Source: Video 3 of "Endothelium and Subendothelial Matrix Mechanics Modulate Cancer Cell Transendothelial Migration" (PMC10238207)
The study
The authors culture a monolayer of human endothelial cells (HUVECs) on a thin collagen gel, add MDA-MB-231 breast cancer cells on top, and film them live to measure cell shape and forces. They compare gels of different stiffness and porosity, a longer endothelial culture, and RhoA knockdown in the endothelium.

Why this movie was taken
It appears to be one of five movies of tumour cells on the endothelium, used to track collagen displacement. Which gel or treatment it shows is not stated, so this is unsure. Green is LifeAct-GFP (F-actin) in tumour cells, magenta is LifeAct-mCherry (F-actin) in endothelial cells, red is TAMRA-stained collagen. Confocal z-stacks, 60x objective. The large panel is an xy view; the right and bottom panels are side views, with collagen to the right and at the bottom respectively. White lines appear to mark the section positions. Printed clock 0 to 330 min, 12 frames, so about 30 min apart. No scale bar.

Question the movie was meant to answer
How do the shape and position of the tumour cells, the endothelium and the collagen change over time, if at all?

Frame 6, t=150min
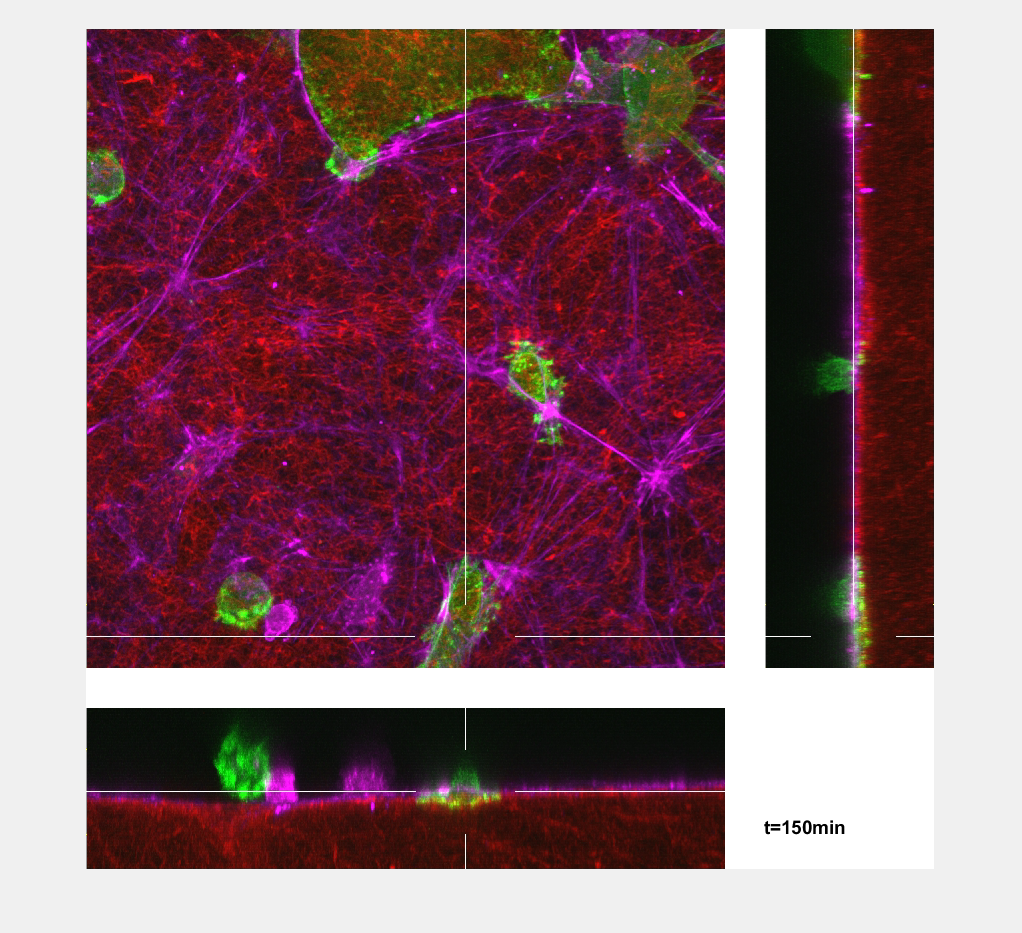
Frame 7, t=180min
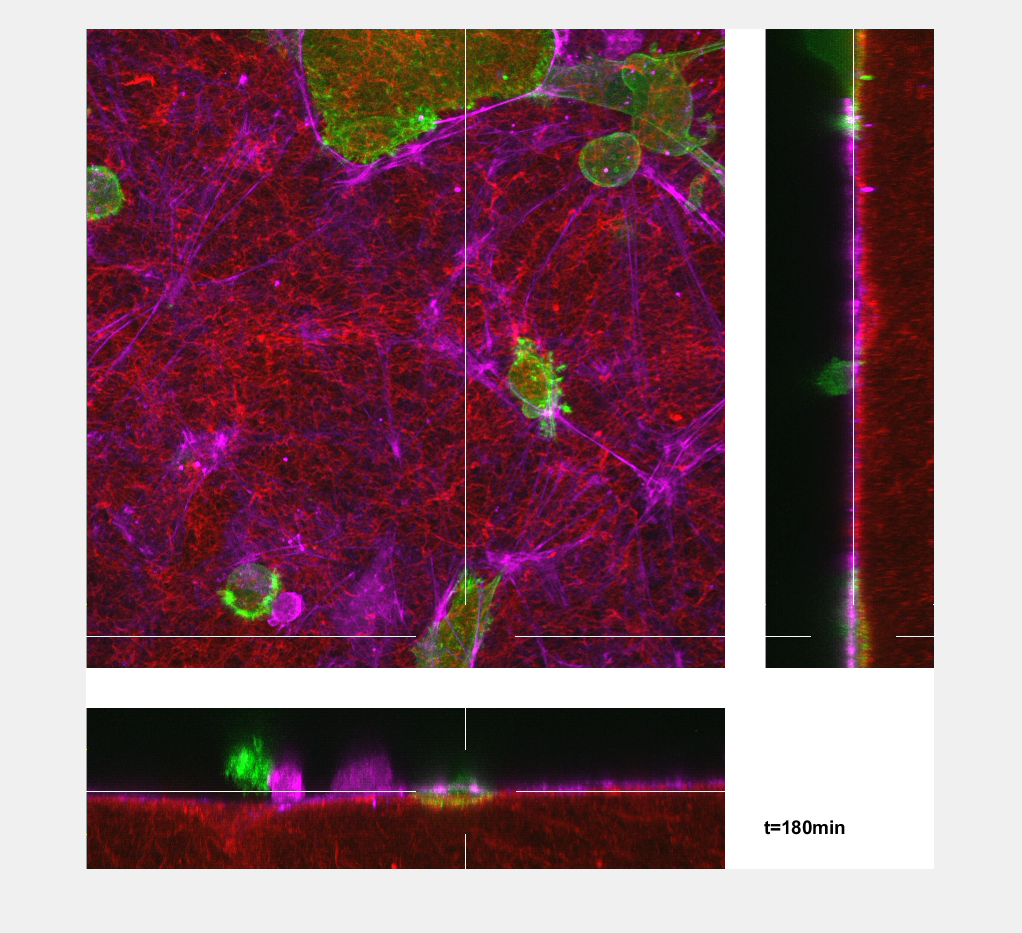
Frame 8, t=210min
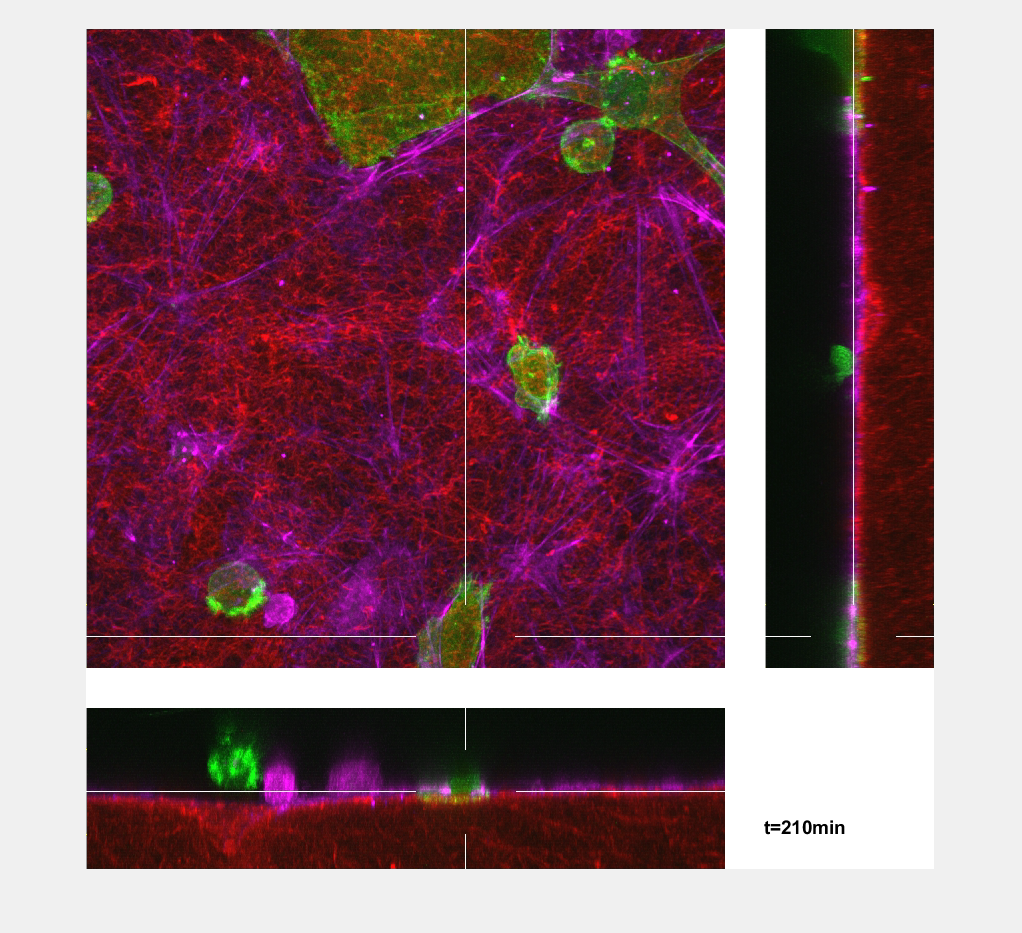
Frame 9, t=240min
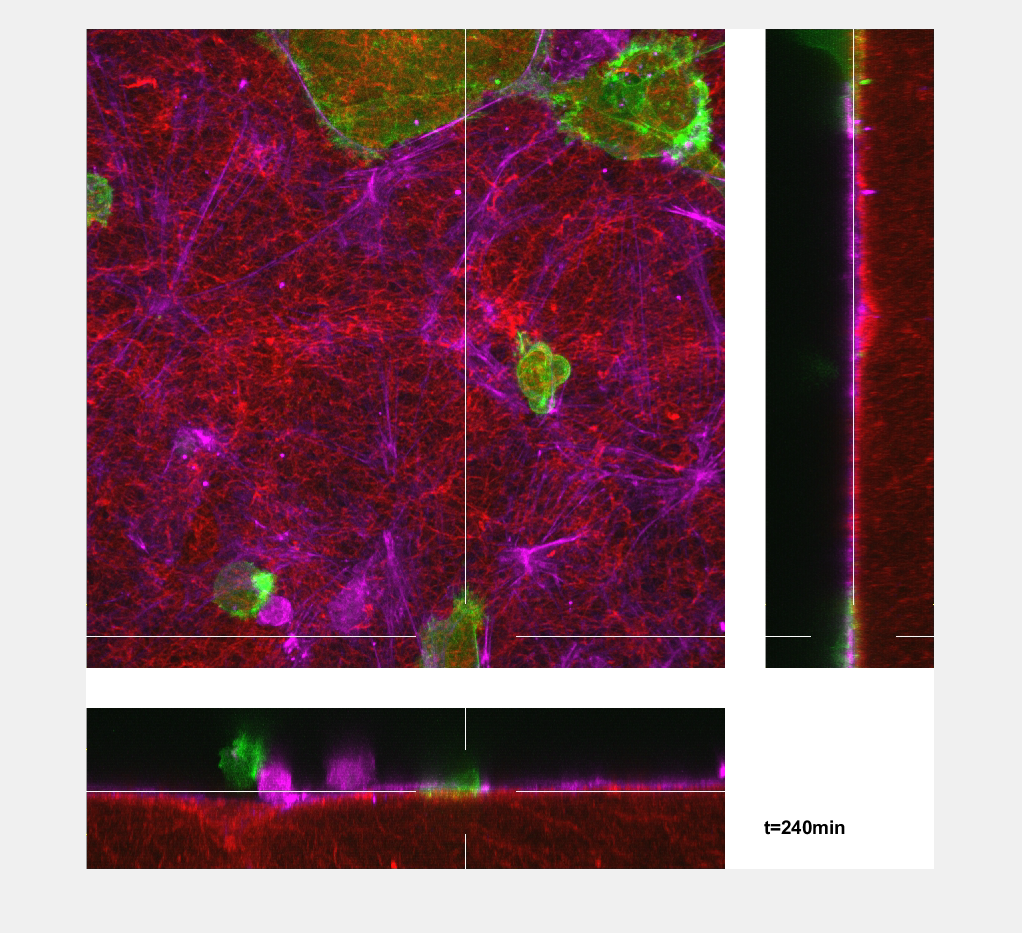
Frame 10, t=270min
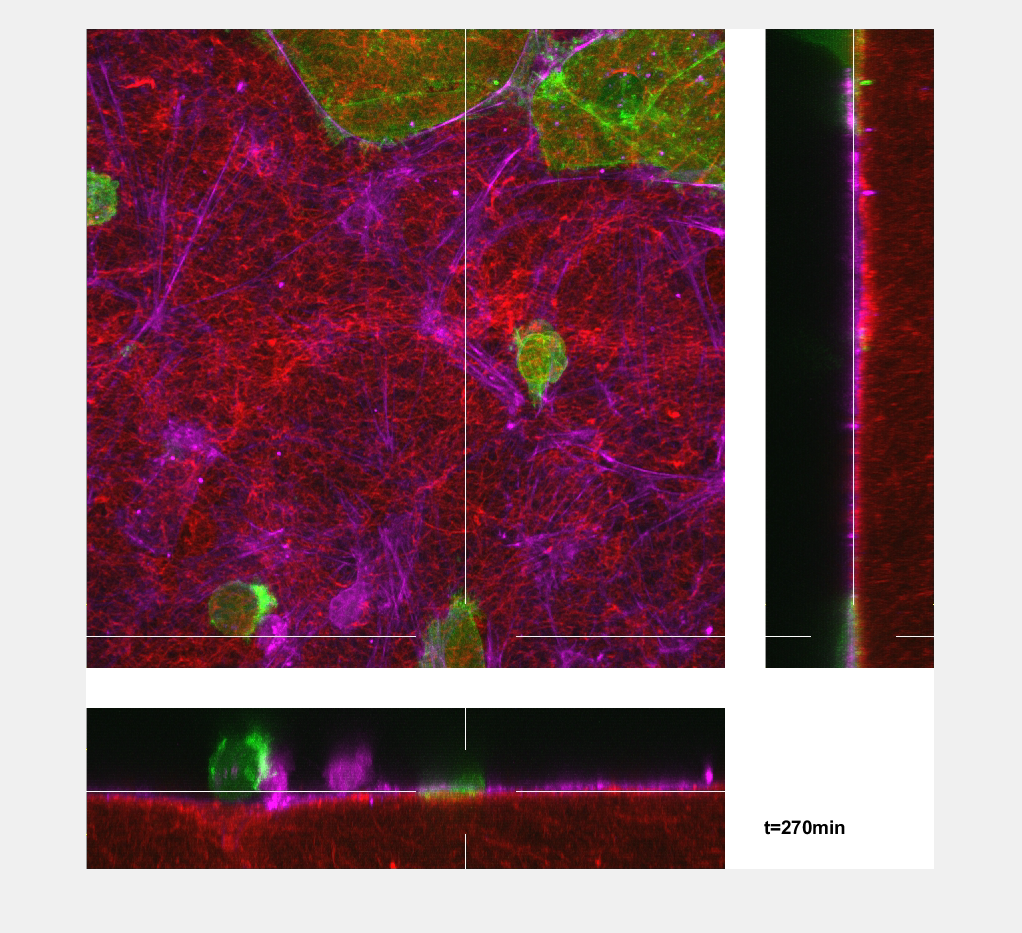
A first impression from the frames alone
Collagen gathers in plane toward a small, stalled tumour cell and stays gathered. Seen: fibres converge from nearly all sides from about 150 min, the patch brightens and bows slightly into the gel, movement ends by about 300 min, and the patch does not disperse. The central cell retracts into lobes during part of this time but keeps or regains a foot at the patch edge. Established: cells can recruit fibres plastically by repeated pulling, and collagen can bond or entangle in place. Inference: the patch may be lasting remodelling by a partly withdrawn cell, by HUVECs, or by both. It may equally be elastic strain held by continued pulling.

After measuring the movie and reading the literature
Collagen stays gathered beside a stalled tumour cell
At one site in one movie, a patch of collagen beside a small, stalled tumour cell was pulled together to about two thirds of its original area and stayed that way to the end, but which cells pulled it and whether the change is permanent are untested.

Two tests this claim needs could not be made: relaxing or lysing the cells, and tracking tumour-free endothelium (Video 1 was viewed but not tracked). Cause and permanence are therefore untested. What follows concerns one patch in one movie.

The collagen gathering is real. Between 150 and 240 min, collagen moved inward from nearly all sides of a patch up-left of the central tumour cell. Collagen ending in the patch shrank to 0.65 of its starting in-plane area, against a median of about 0.93 for overlapping sites over frames 5-12, and held to the end. The tracker recovered a synthetic contraction with slight underestimation and returned none for an unwarped frame. Raw red rose from 92 to 138 while two controls hardly changed. The collagen also bowed slightly into the gel from about 90 min, most at 210 min, with weak later flattening.

Who pulls is mixed. Of eight intervals from 90 min, convergence lay nearer the brightest endothelial actin spot in five, nearer the tumour body in two and equal in one. It was at the tumour cell at 90-120 min, as feet appeared, then 76-89 px from its body during the strong phase. Final area was 0.62 at the endothelial node and 0.90 around the tumour cell. The tumour cell sits in an apparent gap in endothelial actin beside a thick cable, with a foot at the hump edge. Against an endothelial cause: actin brightness does not predict convergence across the field, and neither of two other endothelial actin sites compacted like this. Against a tumour cause: neither of two other tumour sites did, though both are near the grid edge. Video 2, one of four tracked, has strong compaction beside a tumour cell. I favour joint pulling at about 50%.

It lasts through the film. Held elastic strain explains that as well as permanent change does, because the endothelial node stays bright. Mean motion in the last interval was slightly outward.

The source paper reports fibres drawn toward tumour cell and endothelium, falling displacement later, endothelial traction alone and collagen compaction. Its supplement reports incomplete recovery after endothelial removal. The images of Figs S16-S20 remained unopened (captions). The nearest other paper opened, PMC6472805, shows MDA-MB-231 in collagen and HUVECs in fibrin leaving non-recoverable fibre gathering after lysis; PMC5635002 shows permanent bundles between MDA-MB-231 pairs.

This is a measured single case of a known process. Only the setting, a stalled tumour cell beside an endothelial node, is left as new.

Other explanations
1) HUVEC-led alone (about 30%). For: nearer in 5 of 8 intervals; 0.62 at node; slight bowing at frame 4 before visible feet. Against: 0 of 2 other HUVEC sites did it; weak field-wide correlation; nearest to or tied with the tumour at 4->6. 
2) Tumour-led alone (about 20%). For: convergence at the tumour cell in 4->5; compaction stronger nearer the tumour in 6->7 and 7->8 (rho 0.40, 0.27); foot at hump edge; Video 2's minimum is also beside a tumour cell. Against: offset of 76-89 px from the body in the strong phase; rho near 0 or negative in 8->9, 9->10 and 11->12. 
3) Lasting plastic remodelling or held elastic strain: cannot be separated. No re-expansion of the patch over the last 60-90 min, but the HUVEC node also stays bright. Top left partly recovered (0.82->0.94, then 0.89), and the search for sites losing 20% then regaining 10% found none. 
4) Recoil as the HUVEC cable to the lower right was lost at frames 8-9: possible contributor; that area changed little. 
5) Focus, bleed-through, bleaching, drift: not enough, given tracked fibre displacement, raw red rise over flat controls and the synthetic control. Blue fading inflates the field-wide unmixed rise.

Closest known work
Nearest: PMC6472805 (opened, passages): MDA-MB-231 in collagen and HUVECs in fibrin gather fibres over minutes to hours, plateau, and leave non-recoverable deformation after lysis. Same: gathering with a plateau. Differs: cells embedded in 3D, no endothelial monolayer, and a release test was done. 
PMC10238207 (source, opened): same system; pulling toward tumour cell and endothelium, HUVEC traction, incomplete recovery after HUVEC removal; differs in not describing this patch in the parts read. 
PMC5635002 (opened, passages): MDA-MB-231 pairs densify collagen by over 150%, partly permanent after Cytochalasin D; no endothelium. 
PMC9900979 and PMC4909212: abstracts in search only, not opened. 
Left as new: only one example of a persisting in-plane collagen patch between a stalled tumour cell and an endothelial node.

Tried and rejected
Quadrant phase correlation gave inconsistent shifts, so windowed PIV was used. A least-squares focus of displacement vectors scattered widely. Net inward shift by ring (5.6-8.7 px) was similar in every ring and did not single out the patch, being mixed with translation. HUVEC actin against convergence over the field: weak. Tumour distance against convergence: rho 0.13, 0.40, 0.27, -0.02, -0.07, 0.11, -0.15. Sites with clear compaction then reversal: none found. My first version gave the tumour-body offset as 66-90 px; the coordinates give 76-89 px. It also leaned on early gathering as evidence for HUVECs; that loss is not distinguishable from other sites. No scale bar, so pixels are reported.

